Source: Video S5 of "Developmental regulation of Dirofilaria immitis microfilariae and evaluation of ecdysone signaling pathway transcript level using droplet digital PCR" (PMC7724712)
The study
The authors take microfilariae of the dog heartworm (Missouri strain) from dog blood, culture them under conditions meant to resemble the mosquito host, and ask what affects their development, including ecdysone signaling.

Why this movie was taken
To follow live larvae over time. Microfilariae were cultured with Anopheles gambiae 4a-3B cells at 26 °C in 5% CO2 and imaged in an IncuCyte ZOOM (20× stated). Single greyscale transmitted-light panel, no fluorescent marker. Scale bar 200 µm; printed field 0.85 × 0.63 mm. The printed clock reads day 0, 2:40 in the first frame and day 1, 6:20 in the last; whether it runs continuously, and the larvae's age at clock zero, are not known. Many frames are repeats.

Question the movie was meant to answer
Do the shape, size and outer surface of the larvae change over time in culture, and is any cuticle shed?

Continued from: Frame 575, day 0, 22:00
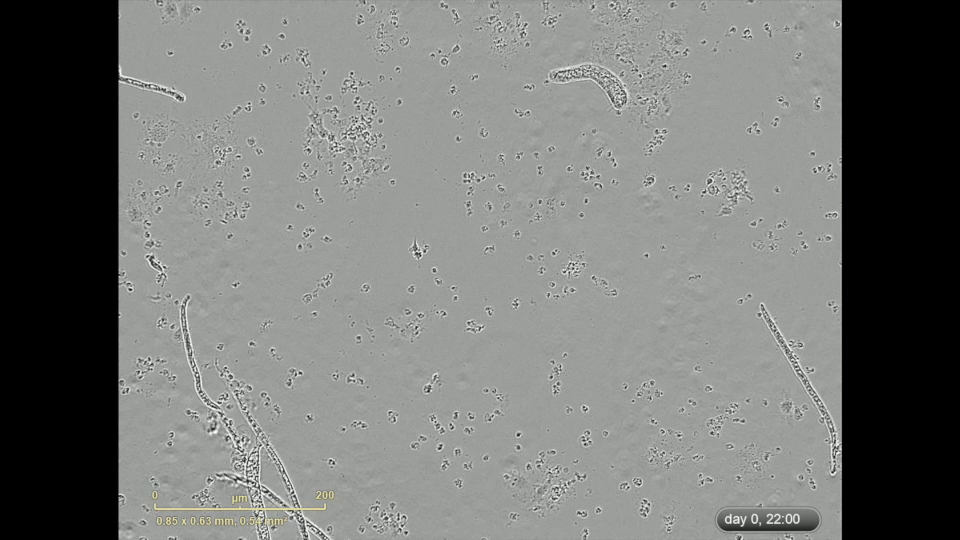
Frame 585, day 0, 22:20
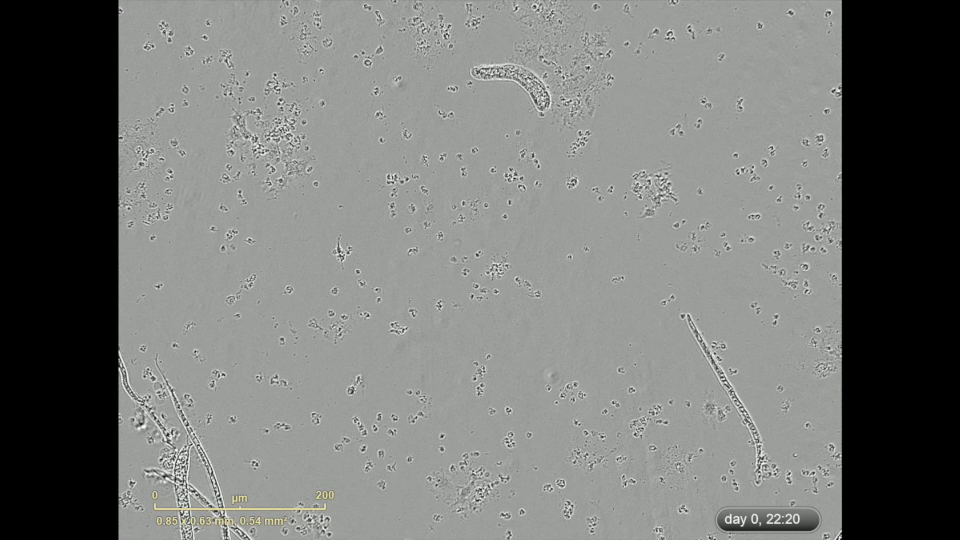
A crossing microfilaria now swings its fine-tipped end, probably by an imbalance of tension between body-wall muscles on opposite sides. Measured against nearby mosquito cells, the tip moves about 20 µm while the body below the crossing nearly holds its place, so the worm pivots locally and straightens. Cells that bordered this end keep their positions as it leaves them. They were therefore not firmly attached to its surface, which argues against strong adhesion by these hemocyte-like cells there.

The hooked slender larva slides about 12 µm tailward, both ends by nearly the same amount and with its curve largely preserved. This resembles slow tail-first travel more than the earlier sweeping, although coupling to the substrate is not visible. Activity has declined but not stopped.

The sausage-like larva keeps its arch, with shifts of only a few micrometres. A field shift of about 90 µm explains the upper-edge worm's disappearance and the hidden blunt end. No cuticle loosening or shedding is evident.

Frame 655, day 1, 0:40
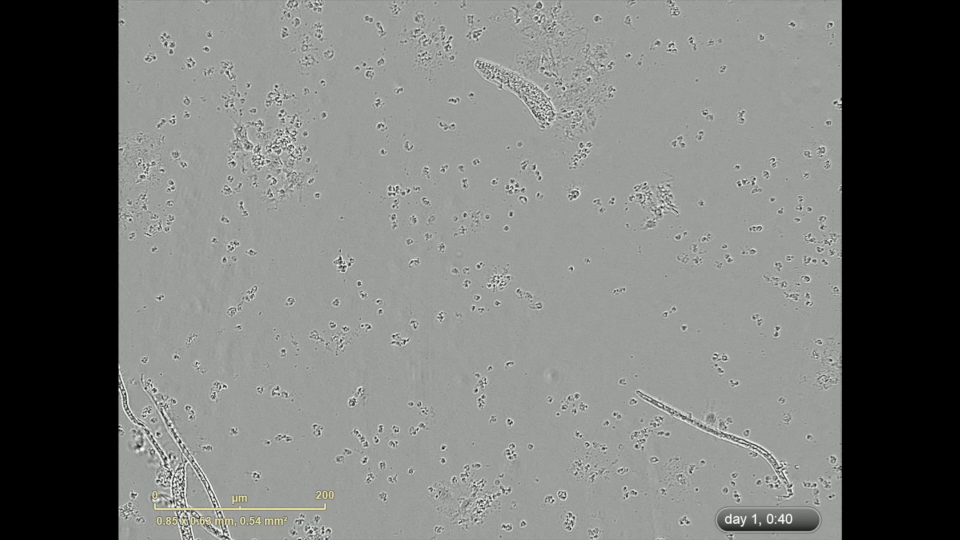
The sausage-like larva straightens and broadens at the same time. Measured against nearby mosquito cells, its tapered end swings back about 25 µm, mostly by 23:40, while the end beside the cell patch stays put. This second reversible bend weakens the idea that adjoining cells braced it; relaxing muscle and cuticle recoil, or contraction on the opposite side, probably opened the arch. Between 22:40 and 0:40 its front quarter widens from about 16 to 21 µm and its rear from 23 to 26 µm, while length rises from 113 to 120 µm. A body of constant volume should thin as it lengthens, so muscle relaxation alone does not fit; swelling, flattening, rolling or a lifting outer layer could. The dark margin of the body also fades while nearby cells stay sharp, and on the inner flank a second pale line runs about 4 µm outside the granular body.

A crossing microfilaria swings its fine tip about 20 µm back toward the cells it had left, by 23:00, then largely holds.

The hooked slender larva rests until 23:40, then its free end sweeps roughly 100 µm by 0:40 and its tail moves about 35 µm. Its length is steady near 230 µm, so body-wall muscles are probably driving a new bout after rest rather than winding down.

The probing mosquito cell retracts its long process by 0:00. No cuticle is cast.

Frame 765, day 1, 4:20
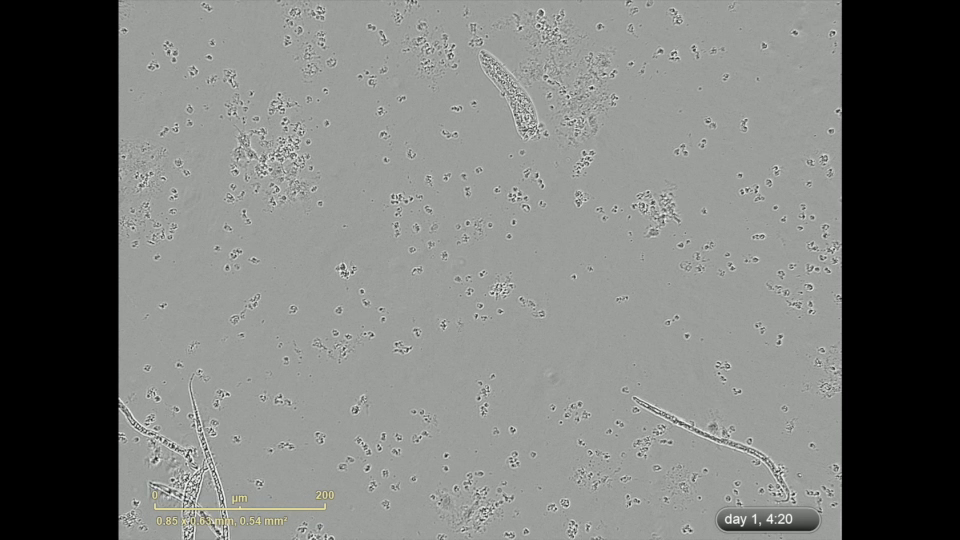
The sausage-like larva loses the smooth outline of its broad end, then pulls away from the mosquito-cell patch and turns as a whole. From 1:00 that end is ragged: granules lie irregularly where a bright margin had been, and rounded bodies sit against it and stay there. These could be adhering mosquito cells, or material leaking from a damaged or opening end. A gap to the patch opens between 1:40 and 2:20. By 4:20, measured against nearby cells, both ends have moved about 25 µm in roughly opposite directions. Body-wall muscle levering the body probably broke a weak contact, though cell traction or let-go could have helped. Its length holds near 120 µm and its front stays about 21–22 µm wide. Along the inner flank, a pale line stands about 4 µm off the granular body at 2:20, a possible loosened cuticle, although no layer is seen coming off.

In the tangle, one microfilaria's fine tip swings about 50 µm between 1:00 and 1:40, further than its earlier 20 µm swings, reaches its furthest point about 2:00 and partly returns by 4:20. A small clump of mosquito cells lies against the tip as it swings, then parts from it. Its neighbour flattens its angle too, so muscle or mutual pushing could contribute. A pointed end exposed beneath them by 4:20 exceeds the small field shift, implying real movement.

The hooked larva has slowed to a slide of a few micrometres, ending that bout. The probing cell extends processes again and retracts them by 4:20.

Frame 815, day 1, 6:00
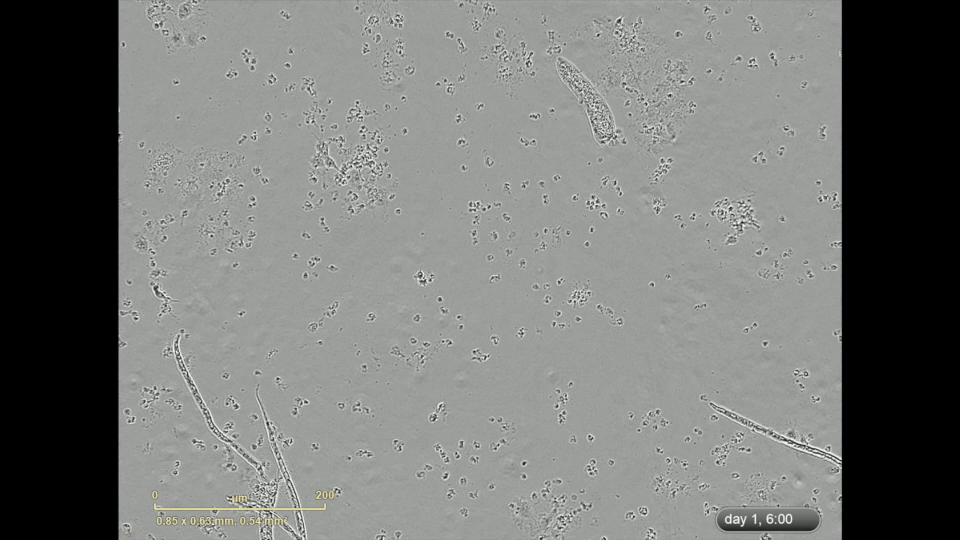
The larvae are mostly at rest, and the one clear muscle action is in a crossing microfilaria. Its fine tip stays hooked until 4:40, then by 5:00 unhooks and swings about 15–20 µm away from the side it curved toward, measured against nearby mosquito cells. The tip curves the other way by 5:20 and partly returns by 5:40. Only the thin end flexes this much, so local body-wall contraction and relaxation is likelier than a push on the whole worm.

The hooked larva keeps its pose while its tail remains visible, through 5:40, consistent with rest between bouts; the mosquito cells near its tail stay attached. The sausage-like larva keeps its curve and length near 120 µm, with shifts of only a few micrometres; its turn has held without the former cell contact. Its broad end stays ragged, with rounded bodies against it, so that change is lasting. Damage cannot be ruled out, and the stillness could reflect rest or decline.

By 6:00 a field shift of about 90 µm exposes the neighbouring worm's blunt end, not growth. Its exposed surface shows no evident loosened cuticle, and no cast cuticle is evident elsewhere.

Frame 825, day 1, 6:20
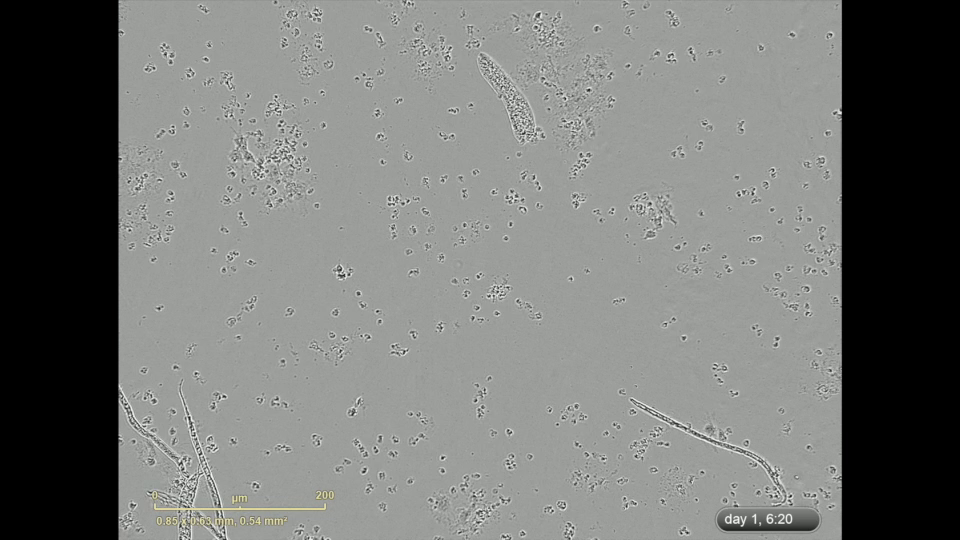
The larvae end the recording largely at rest. A field shift of about 90 µm carries cells and worms together, hides the neighbouring worm's blunt end and brings the hooked larva's tail back into view. That larva still measures about 230 µm along its body, and its visible part keeps the same pose, so the rest between bouts continues. A crossing microfilaria's fine tip moves only about 5 µm relative to the nearest mosquito cell and looks slightly straighter, probably a small muscle adjustment.

The sausage-like larva is about 120 µm long, against roughly 137 µm at the start, while its front quarter is about 22 µm wide against 13 µm and its rear about 27 µm against 20 µm. Shortening of 11% at constant volume would widen a body by only about 6%, so contraction alone cannot account for this; early remodelling, swelling, flattening, rolling or a lifted outer layer remain possible. Its ragged broad end keeps damage among the explanations. Across the movie, larvae bend and travel intermittently, yet no cuticle is seen to come off. A little over a day is probably too short to exclude a later moult.

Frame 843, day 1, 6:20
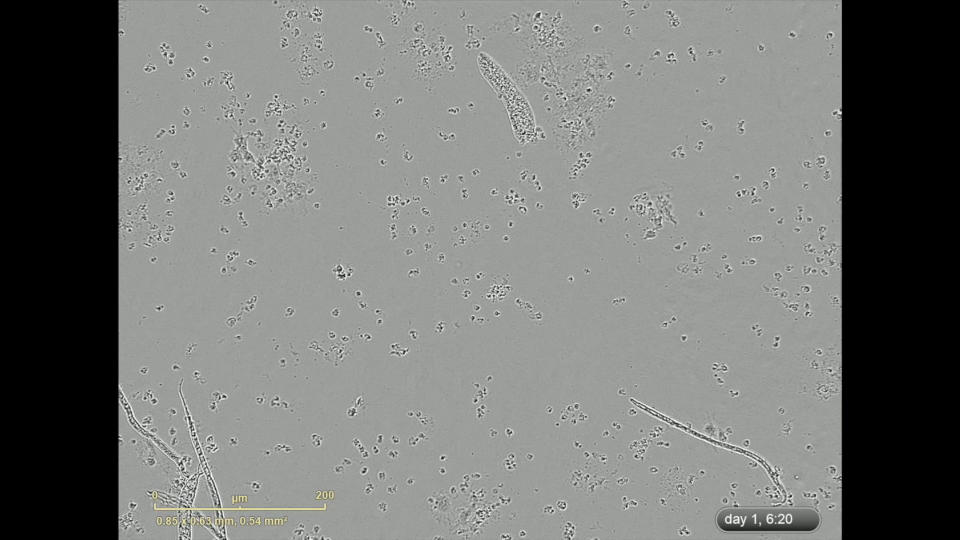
The larvae and mosquito cells show no change here because the clock stays at day 1, 6:20 and the same capture is repeated. No culture time is sampled, so this stillness says nothing about muscle rest, viability or developmental arrest.

The culture's last recorded state therefore stands. The slender microfilariae keep thin, elongate bodies beside the short, thick, granular larva, which is now broader than at the start and ragged at one end. No larva has cast a cuticle in view, though the thick larva's pale outer lines leave loosening open. The reversible bends seen earlier remain the best evidence that the thick larva was alive then; they do not show its condition now. Its form still resembles a mosquito sausage-stage L1, but it was already thick in the first frame, so the movie does not show the change from slender to thick happening. Whether it would go on to moult lies beyond this recording.

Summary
Heartworm microfilariae stay arrested in dog blood until a mosquito takes them up; in other work, L1s then shorten, thicken and moult twice. Here slender larvae and one sausage-like larva share a culture with hemocyte-like mosquito cells, and both forms are present from day 0, 2:40. The larvae move in bouts, probably by body-wall muscle bending a pressurised body. The sausage-like larva bends by 8:20 and shortens from about 135 to 115 µm by 10:40, recovers its length as it straightens by 14:20, shortens again by 19:20, and arches and straightens again by 23:40. It broadens between 22:40 and day 1, 0:40, its broad end turns ragged from 1:00, and it parts from a cell patch between 1:40 and 2:20, then turns. A hooked slender larva travels into view between day 0, 15:20 and 19:00, thrashes around 20:00 and again before day 1, 0:40, then rests at a steady length near 230 µm, carrying attached mosquito cells. Crossing microfilariae mainly flex their fine tips. Meanwhile other mosquito cells extend and retract processes; one loses two long processes between 14:00 and 14:20, leaving a fragment behind. Stage shifts cause several apparent arrivals and losses at the field edge.

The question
The movie answers this partly. Shape and size do change in one larva: the sausage-like worm goes from about 137 µm long at day 0, 2:40 to about 120 µm at day 1, 6:20, while its width rises from about 13 to 22 µm in front and 20 to 27 µm behind. Part of the shortening is reversible contraction, but the width gain is too large for that alone, and swelling, flattening or rolling could mimic development. The one slender larva seen whole keeps its length from day 0, 19:40 onward. The thick larva's surface also changes: a clear cap about 5 µm deep appears at its tip by 19:20, a pale line stands about 4 µm off its flank on day 1, and its broad end becomes ragged. These may be loosening cuticle, but focus effects or damage could explain them, and no cuticle is seen to come off any larva. The transition from slender to thick form is not shown, and about 28 clock hours cannot exclude a later moult.

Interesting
1. The sausage-like larva widens while lengthening slightly (22:40 to day 1, 0:40), which contraction at constant volume cannot do. Its dark margin fades over the same hours. I am fairly confident of the change and unsure of the cause: early remodelling, a lifting cuticle, flattening, or failing turgor before damage. Focus stacks for volume, a cuticle stain and a viability dye would separate these.

2. The thick larva bends reversibly over hours, while the slender larva moves in bouts separated by rest. Slowness need not belong to the stage, since in the same study's sausage-stage recordings some larvae travel while another holds still. I am fairly sure of the movement, but only one thick larva was followed. Fast video of many staged larvae, with a viability dye, would test it.

3. Mosquito-cell contact is mixed. A small cell clump stays fixed near the hooked larva's tail from about 17:40 to the end, through more than 200 µm of travel and a vigorous sweep, whereas other cells are left behind when a fine tip (22:20) and the thick larva's broad end (day 1, 1:40–2:20) move away. A few hemocyte-like cells may therefore bind firmly without building up a layer. Confidence is good for the carried clump and low for the reason. Adhesion assays with live, killed and surface-stripped larvae would help.

